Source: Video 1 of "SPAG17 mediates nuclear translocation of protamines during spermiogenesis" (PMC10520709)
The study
The authors compare germ cells and sperm from wild-type and Spag17 knockout mice, and ask whether SPAG17 takes part in handling protamines, the small proteins that replace histones and pack sperm DNA.

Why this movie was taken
It is a control check on the sperm collected for the study, one of a pair of movies, one per genotype. Sperm from the cauda epididymis of adult wild-type mice were released through cuts in the tissue into pre-warmed (35 °C) Medium 199 with 4 mg/ml BSA, allowed to swim out for 10 min, and viewed by phase contrast light microscopy. There is no fluorescent marker. Single panel, 97 frames; frame interval, playback speed and scale are not stated.

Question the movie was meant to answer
What movement, if any, do the sperm in this sample show, and do they progress through the medium?

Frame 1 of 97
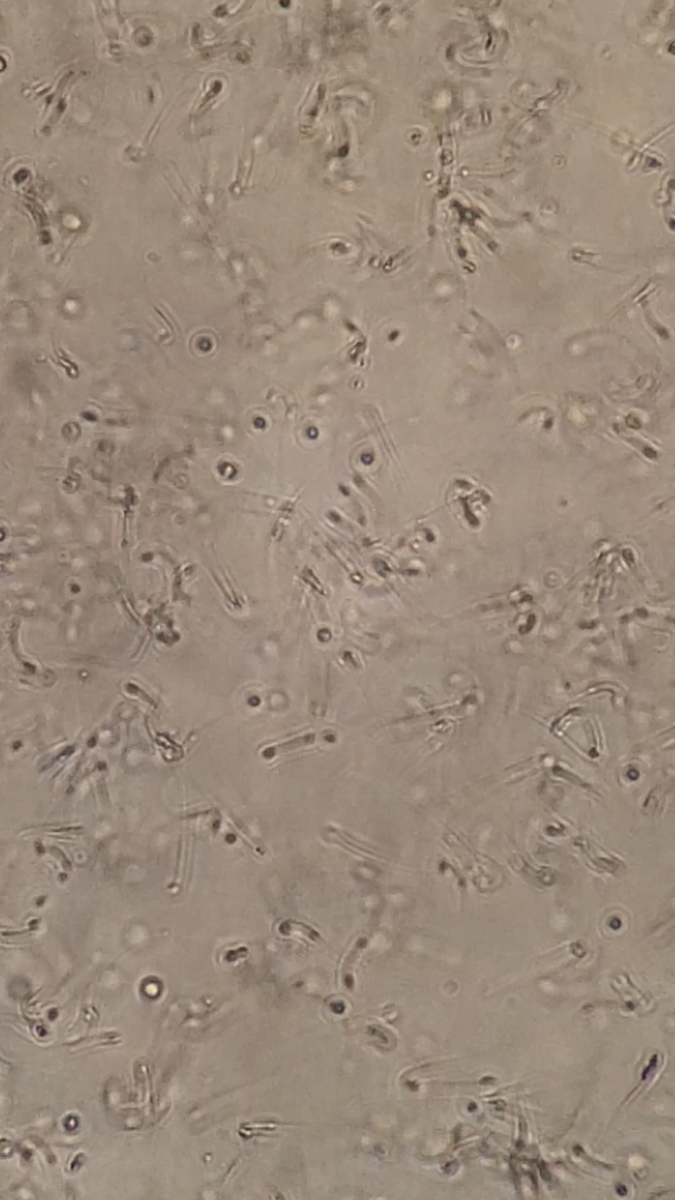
These are mouse sperm just released from the cauda epididymis, where they are stored mature but largely quiescent. Each has a compact head of condensed, protamine-packed DNA, a mitochondria-rich midpiece and a long flagellum. Within the flagellum, dynein arms slide the microtubule doublets of the 9+2 axoneme to make bends. SPAG17 is known from other work as a component of the central-pair apparatus, which helps coordinate those dyneins, so its loss could affect swimming separately from any role in protamine handling. In general, dilution into bicarbonate- and calcium-containing medium activates soluble adenylyl cyclase, and the resulting cAMP–PKA signalling starts or strengthens beating. The movie tests whether these presumably wild-type sperm beat, and whether beating carries them forward.

The sperm are now dispersed at high density and at many orientations and depths, with dark heads or midpieces and much fainter tails; a few gather in tangles, where attachment could hinder progress. Several flagella appear as paired or fanned lines, which could mean beating during the exposure, but neighbouring tails, phase halos or video frame blending could look the same. The round bodies among them are probably shed cytoplasmic droplets or other epididymal cells and debris. One frame cannot establish motility; displacement of individual heads must show it.

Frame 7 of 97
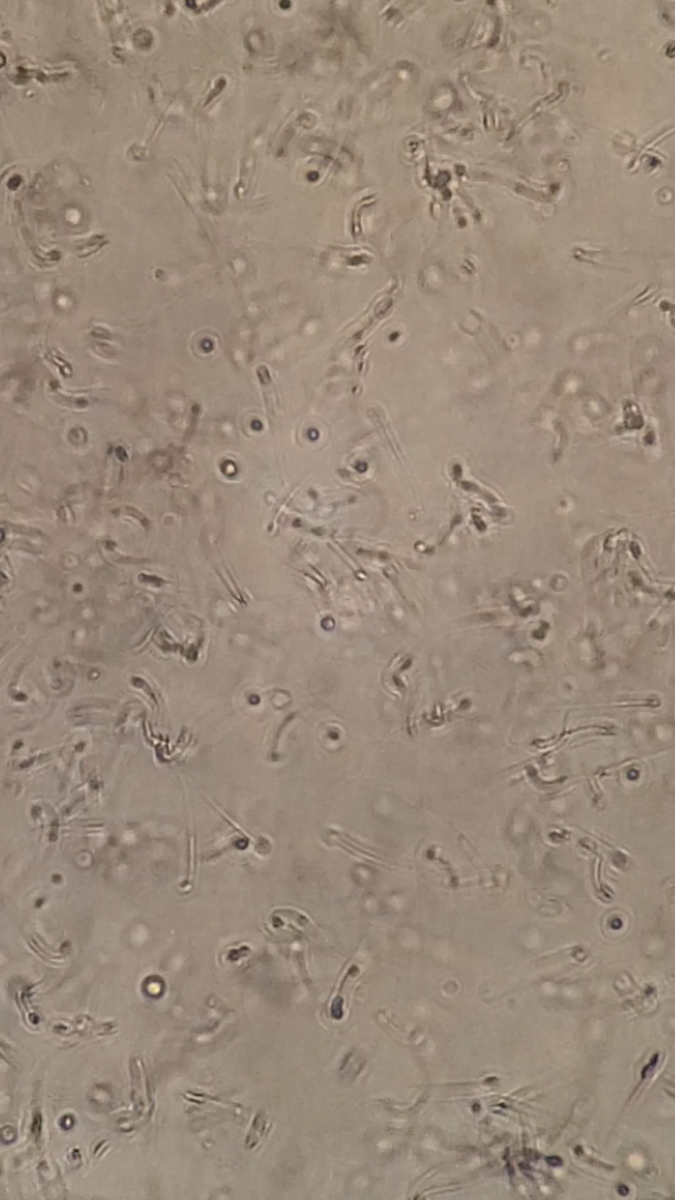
Many of these sperm are actively motile: their bodies bend, reorient and change places from one frame to the next, while free round bodies scattered among them barely shift. That contrast argues against bulk flow or stage drift and points to dynein-driven flagellar beating. Sperm disappear from some spots and appear in previously open medium, which suggests progression, though some may simply be crossing the focal plane, and the steps are too large to follow most individuals confidently.

Motility is mixed. In the tangle left of centre, sperm repeatedly change posture but the group stays put, so attachment is probably turning thrust into local thrashing. Other sperm hold the same place and shape throughout; they may be stuck, immotile or dead. Several of these still cells keep their paired tail outlines, so there the doubling more likely reflects phase edges or neighbouring tails than the beating I suggested earlier.

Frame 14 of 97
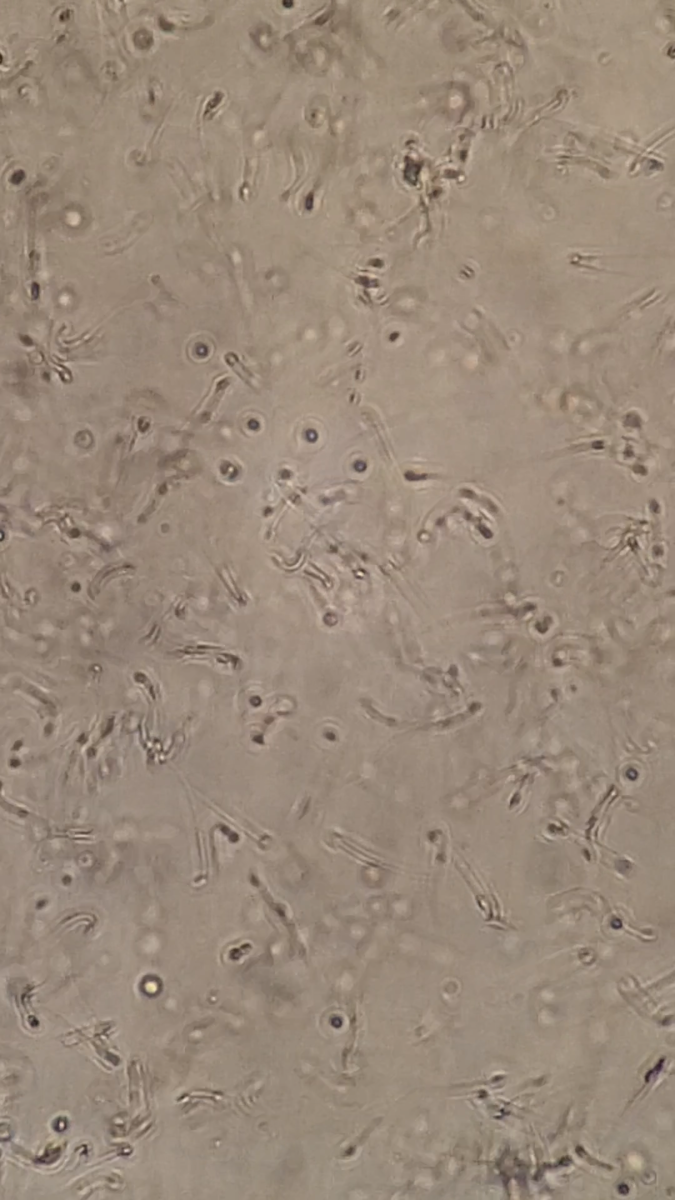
Some of these sperm convert flagellar bending into forward movement, and here one can be followed. Right of centre, a sperm in a small cluster turns from steep to nearly horizontal and pulls head-first into open medium. It shifts in every step and gains about two head lengths, while the neighbours it leaves and the nearby round bodies hardly move. This supports the progression I inferred earlier better than cells merely appearing and vanishing did, though no speed can be given without a scale and a frame interval.

Other sperm beat without much gain. In the upper tangle, and around a round body near its right-hand margin, cells swing into new positions while the group stays put; probably heads or tails are stuck, so dynein-driven thrust becomes pivoting. A sperm with a forked tail outline still has not moved, so the mixture of progressive, tethered and still cells persists. Working axonemes fit a wild-type sample, but motility alone cannot confirm genotype or report on protamine packing.

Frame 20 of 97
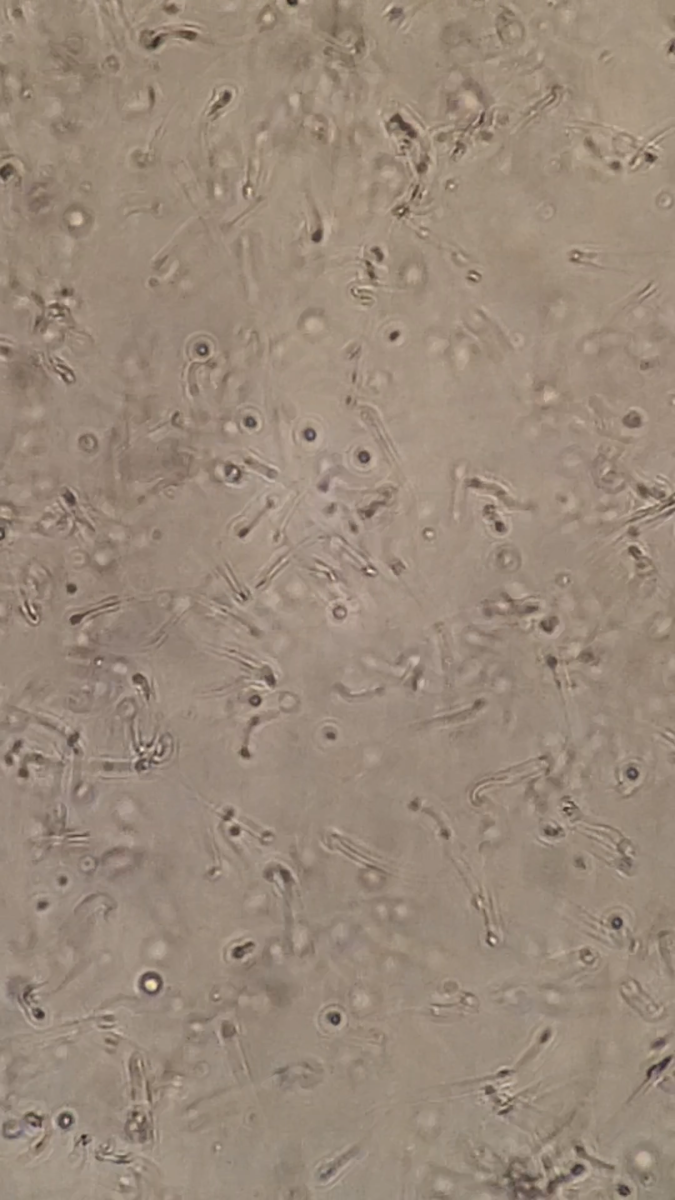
These sperm still turn axonemal bending into stepwise progression. The sperm that left the right-of-centre cluster swims on, head-first and with its head swinging, by nearly three head lengths toward the centre. A second dark-headed sperm, higher above centre, shows how such gain builds up: its head stays roughly in place, then advances in two or three small steps, swinging to one side and finally back across its path as the tail trails behind. Its net gain is about two head lengths, while nearby round bodies barely shift, so drift is unlikely. The side-to-side yaw is the expected reaction to a flagellar beat, as the head is pushed opposite to the bending tail. Frames this sparse cannot give beat frequency, nor show whether this is normal swimming or hyperactivation.

Just beside the second sperm, a small cluster keeps rearranging, with tails swinging and once curling into a loop, yet its centre stays put: dynein is working, but probably against a tether. The tangle left of centre behaves the same way. The fork-tailed sperm remains still, so inactivity in some cells is persistent rather than a brief pause.

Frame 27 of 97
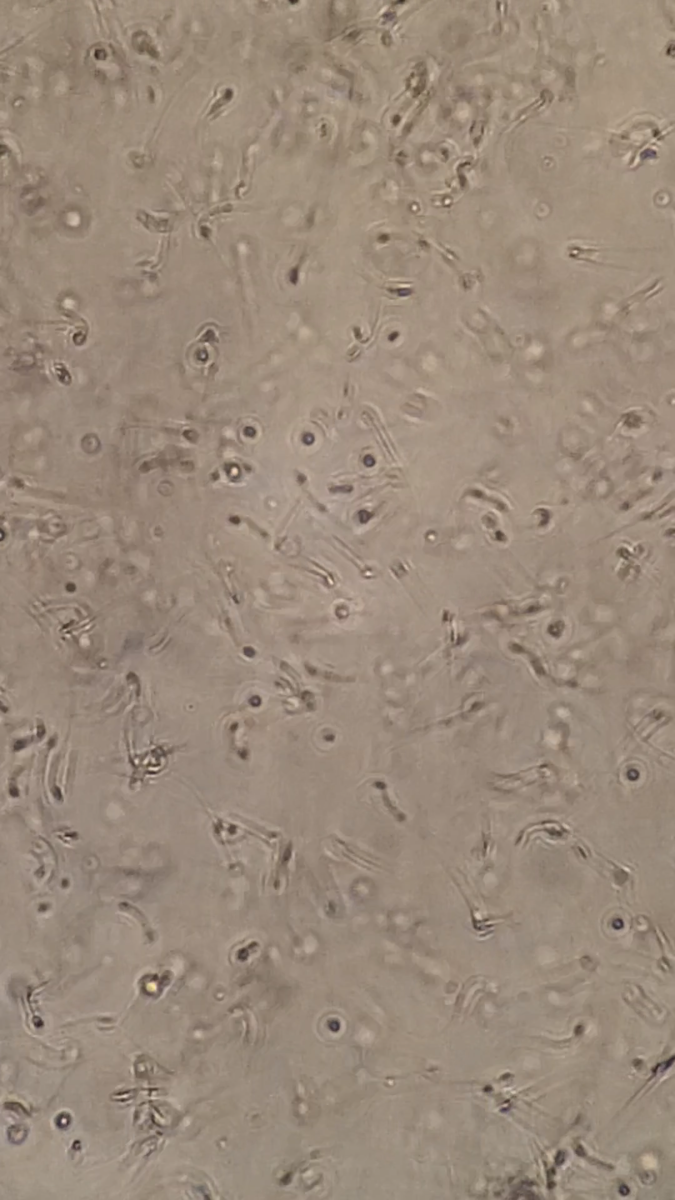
Beating now carries one sperm and stalls another. The dark-headed sperm high above centre keeps advancing, by about two head lengths, with its head swinging across its path. The one that left the right-of-centre cluster stops gaining: its head swings from side to side but ends almost where it began. Its axoneme is clearly active, so beating need not give steady progress even in a cell that was swimming.

Other cells also turn around a spot. One beside a round body left of centre points downward, bends into a shallow U, swings diagonal, shortens almost to an end-on dot, then reopens as a hook, while the round body holds still. The shortening suggests that the cell tilts through the focal plane. Its flagellum is probably stuck, though a tight circular path could look similar in such sparse frames. Right of centre, a sperm-like body reaches horizontally into open medium and is gone or drawn back soon after.

The upper tangle loosens: a strand of sperm trails from it, then breaks up, though departures cannot be traced. The fork-tailed sperm remains motionless.

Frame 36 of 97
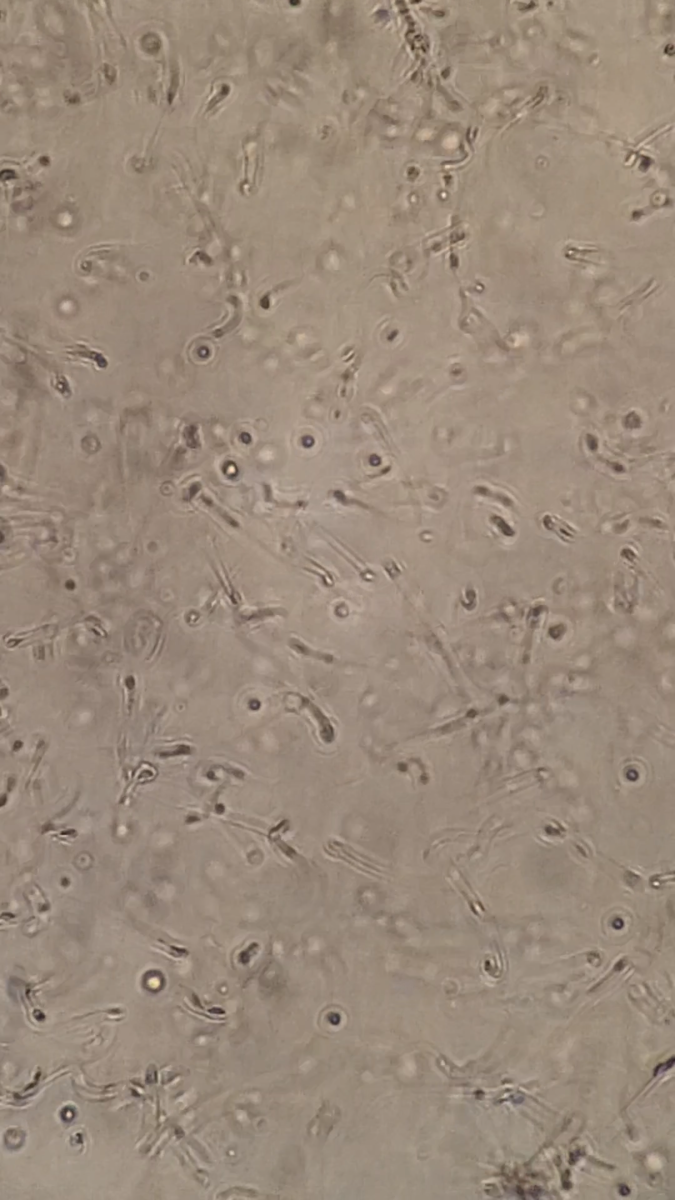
Flagellar thrust is now pushing a sperm out of the tangle left of centre, but does not clearly free it. A dark tip first shows at the edge of the tangle's looped tail, then lengthens over several frames into a nearly straight body pointing outward. By the end it has tilted and its tip has drawn back slightly. The sperm is probably still held by its tail, though a tilt through focus could also shorten it.

Just beyond, a sperm curls into a tight arch, flips and reopens within about its own length while the round body above it stays put. No tether is visible, so strong bending alone can fail to carry a cell forward. By contrast, the dark-headed sperm that had stalled swims again, gaining about one and a half head lengths unevenly as it passes above some still, doubled-outline sperm near centre. The sperm higher above centre gains about two. The still cells each end in a single head, so their paired lines are probably the two edges of one flagellum.

A dense strand of sperm stands again at the upper margin, so the loosening was not lasting dispersal. The fork-tailed sperm remains inactive.

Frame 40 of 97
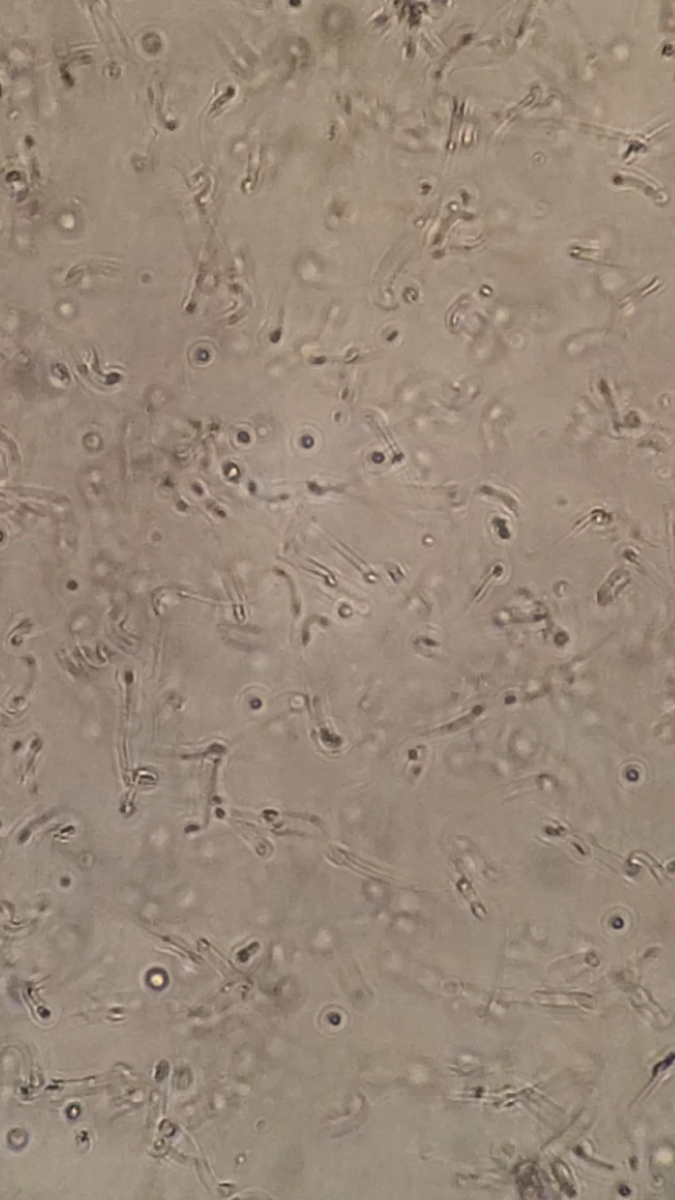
Continuous progression is now clearer, because two free sperm gain ground in step after step. High above centre, the dark-headed sperm followed before advances by about two head lengths, head leading and tail trailing; its head swings to one side late on and then returns, while the nearby round body hardly moves. This fits propagating flagellar bends producing net thrust along with side-to-side yaw. The dark-headed sperm that left the right-of-centre cluster, now above the still, doubled-outline cells, also advances head-first by a little over one head length, less evenly.

Near the left margin, another axoneme bends strongly without carrying its cell away: the sperm extends nearly straight, kinks behind the head, then closes into a hook while its head stays near one spot. Its tail is probably held, though hyperactivation-like bending could look similar, and beat waveform cannot be resolved here. The tangle left of centre still splays and regathers around the same place, and the doubled-outline cells remain inactive.

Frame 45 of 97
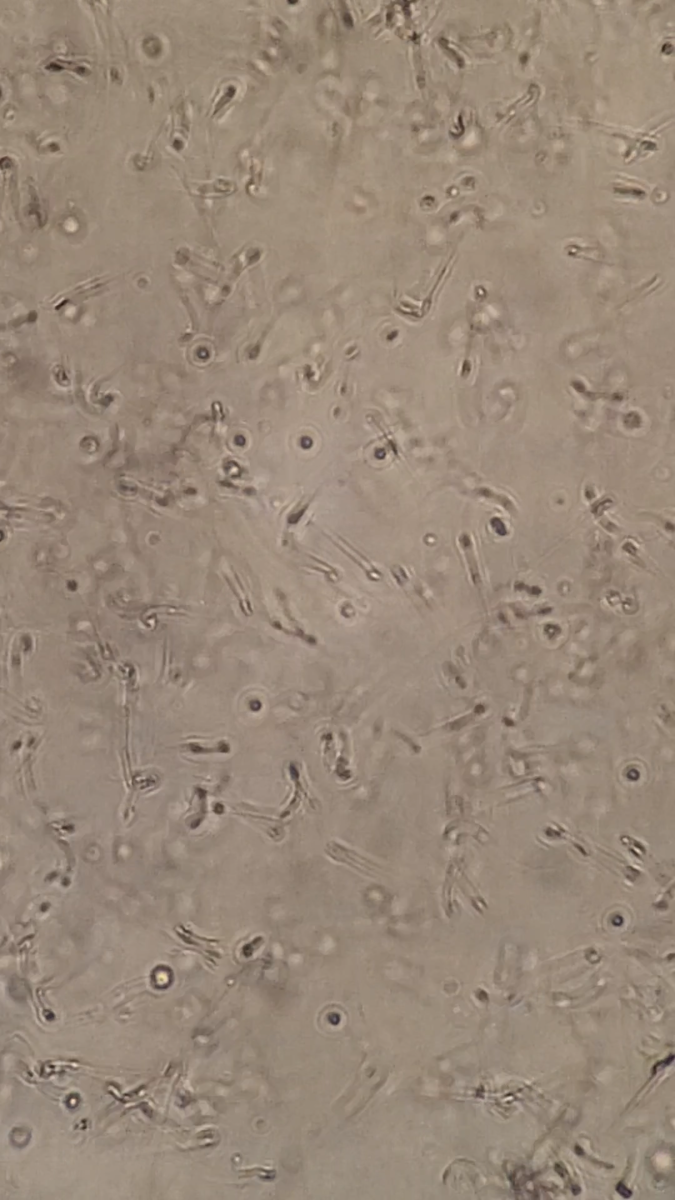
Alternating flagellar bends are still driving the dark-headed sperm above the still, doubled-outline cells, and its side-to-side yaw is now easier to see. The head swings to one side and back in nearly every step while the cell turns from almost horizontal to steeply diagonal, and it gains roughly two head lengths overall as the round bodies nearby hold position. The path is therefore a zigzag with a slow turn, probably from a slightly asymmetric beat; the frames are too sparse to take this alternation as the true beat rhythm.

Just beneath the still cells, what looks like one sperm spreads flat, folds into a hook and reopens diagonally without leaving its spot. Two separate bodies lie there at the start, so this is probably two touching or crossing cells; a hidden attachment or tight circling could hold them there. Farther below and to the left, sperm joined at an angle come apart, regain that shape and separate again, so thrust is rearranging the group, not clearly dispersing it. The doubled-outline cells remain inactive.

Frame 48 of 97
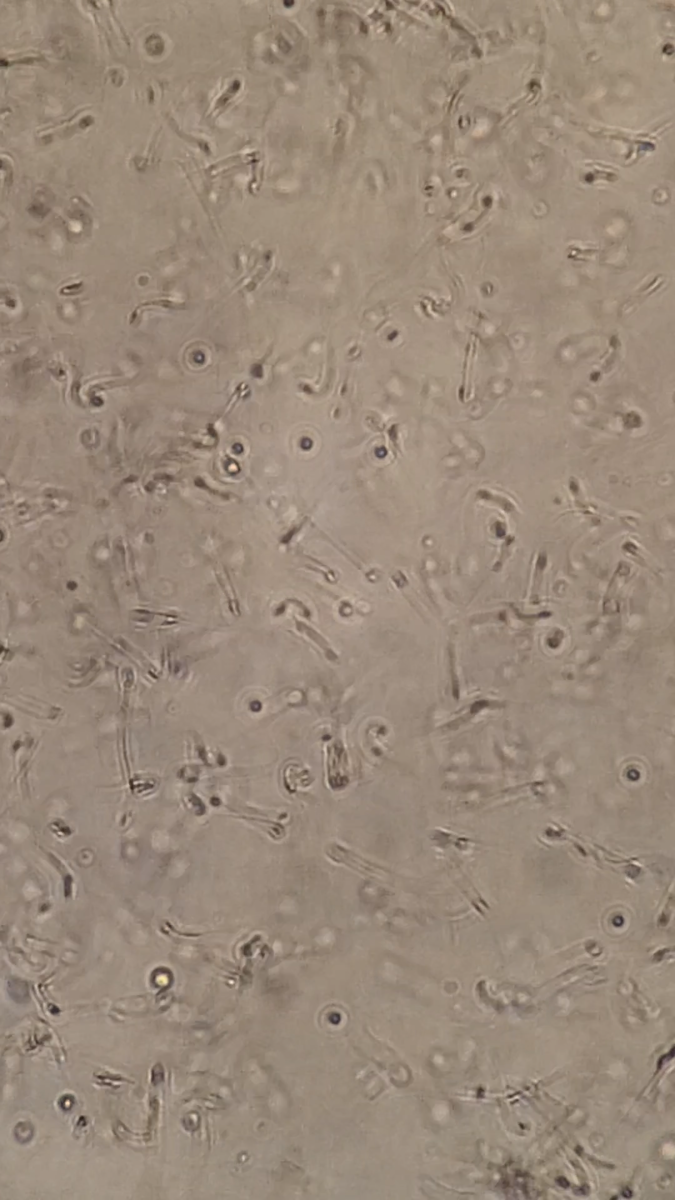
Deep bending near the head now dominates this patch, and most of it produces turning instead of travel. Below the still, doubled-outline cells, a compact, folded shape opens into an arch with a straighter body pointing away from it. These are probably the same two touching or overlapping cells, so some apparent folding may be one crossing the other.

Lower down, a sperm goes from nearly straight to a shallow curve, then a hook and a tight C, within about its own length, if it is one cell throughout. Sliding probably favours one side of its axoneme. Such asymmetric bends can resemble hyperactivation, but in mouse sperm that usually needs longer capacitation, and a held tail would look similar.

The dark-headed sperm above still zigzags, its head swinging to steep and back while gaining roughly one head length. The doubled-outline cells stay put, so motility remains mixed.

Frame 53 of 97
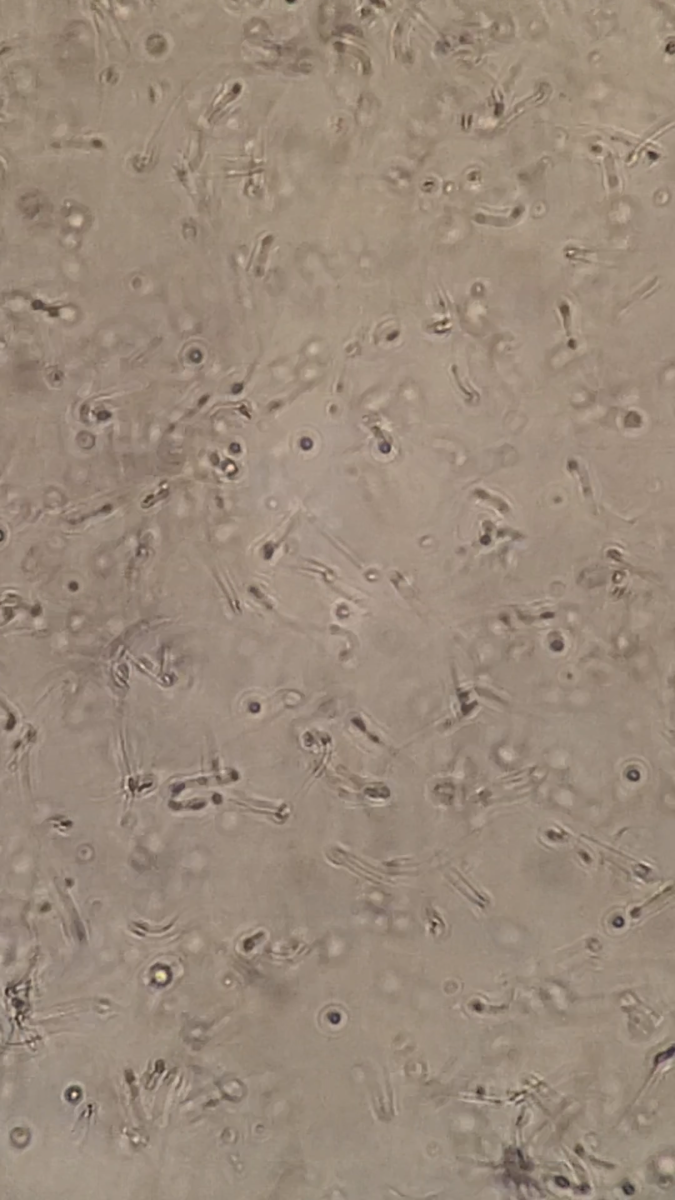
Most flagellar power in this patch goes into pushing neighbours around or pivoting in place. Beside an inert sperm with a paired tail outline, a compact group swings its bodies through arches and ends as two almost parallel cells in a hairpin arrangement. The inert sperm barely shifts throughout, so it is probably anchored, and its motile neighbours may be caught on it or on each other.

Above the bright round body, a sperm shortens to a small spot, reopens, almost vanishes and returns as a shallow curve in the same place. If it is one cell, its beat is probably tilting it repeatedly through focus around a held point. Near the left margin, another sperm appears to progress head-first by about two head lengths, unevenly, while fading as it leaves focus.

Farther down that margin, several beating cells now crowd into a dense tangle, perhaps by sticking together, though overlap could look the same. Elsewhere, the dark-headed sperm above the still, doubled-outline cells gains about one more head length, though its head swings over several times that distance.

